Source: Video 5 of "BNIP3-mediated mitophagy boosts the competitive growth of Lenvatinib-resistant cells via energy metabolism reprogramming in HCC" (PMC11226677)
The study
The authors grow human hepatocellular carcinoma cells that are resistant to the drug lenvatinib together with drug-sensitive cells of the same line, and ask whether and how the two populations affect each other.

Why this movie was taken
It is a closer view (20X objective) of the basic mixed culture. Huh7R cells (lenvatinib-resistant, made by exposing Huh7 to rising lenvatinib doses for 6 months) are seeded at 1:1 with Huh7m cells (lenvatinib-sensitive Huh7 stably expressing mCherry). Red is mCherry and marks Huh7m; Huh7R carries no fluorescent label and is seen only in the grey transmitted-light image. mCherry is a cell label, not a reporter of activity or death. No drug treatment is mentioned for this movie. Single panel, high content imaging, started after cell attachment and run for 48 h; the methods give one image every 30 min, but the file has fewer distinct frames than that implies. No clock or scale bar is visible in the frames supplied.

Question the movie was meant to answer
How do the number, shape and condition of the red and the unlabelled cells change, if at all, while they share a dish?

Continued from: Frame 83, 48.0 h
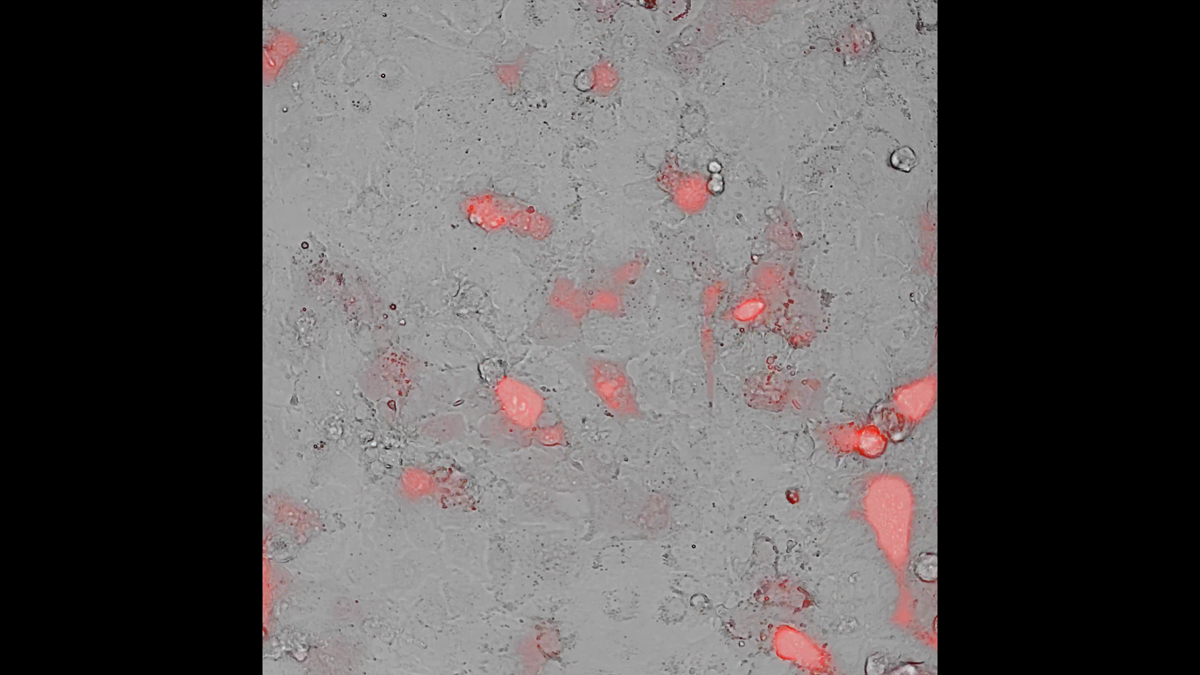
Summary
Huh7R and Huh7m cells share one surface, where they grip, crawl, contract and sometimes divide or detach. At 0 h both are sparse, with round cells in each population, and cells cover roughly 60% of the field. By 19.9 h they cover about 80%, and by 48 h over 95%, mostly as a flat, largely unlabelled layer dotted with granules. Growth, immigration and spreading could all contribute. Huh7m cells do not expand similarly: by rough count, labelled bodies go from the low thirties to the high twenties, and strongly labelled area stays at 4–5% of the field, although faint label spreads from about 10% to 13%. Huh7m divisions are likely near 7.6, 8.8 and 31 h, so losses or departures probably offset some births. Much rounding and blebbing reverses, in both populations. Some Huh7m cells are lost, most strikingly the cell that contracts and beads at 35.1 h, then collapses by 35.7 h.

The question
The movie answers partly. Unlabelled cells fill most bare substrate while Huh7m number stays flat or falls slightly; most surviving Huh7m cells are spread or elongated. A mild disadvantage of Huh7m fits. The paper's 10X movies support this: each has a break near its middle, and before it mCherry-positive area grows about 1.2–1.3-fold whether Huh7m is alone, with parental Huh7 or with Huh7R. After it, the area grows about 1.4–1.7-fold alone or with Huh7, but stays level (0.9–1.0-fold) with Huh7R. One movie per condition and unequal crowding limit this, and area is not cell number. The mechanism is not visible: the 35.1 h cell shows probable Huh7m death beside a granular neighbour, but contact is not cause, and most losses look like detachment.

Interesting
First, faint cells hold mCherry-positive granules at 9.4, 19.9, 35.1 and 48.0 h, and bright vesicles persist among granular cells after the 35.7 h collapse. mCherry withstands lysosomal acid and proteases (PMC10085801), so these may be Huh7m cells degrading their own protein, or cells that took up Huh7m remains. Labelling Huh7R with a second nuclear colour and lysosomes with LAMP1 would decide.

Second, rounding is a poor death marker here. Granular cells repeatedly contract, bleb and reflatten, and one stays a sphere against a Huh7m cell from 12.9 h to about 33 h before flattening. Cyclic actomyosin tension with weak adhesion is probable. Blebbistatin or a ROCK inhibitor should stop the cycles if so; caspase-3/7 and membrane-impermeant dyes would identify true death.

Third, a ringed round body lies in a faint flat labelled cell beside the broad polygonal Huh7m cell, clearest at 19.9 h, suggesting uptake of debris or a neighbour. Entosis, one live cell entering another, is known in hepatocellular carcinoma (PMC10787830). Confidence is low, since overlap looks alike and a later remnant vanished by 42.1 h. Confocal stacks with a membrane dye would test enclosure.

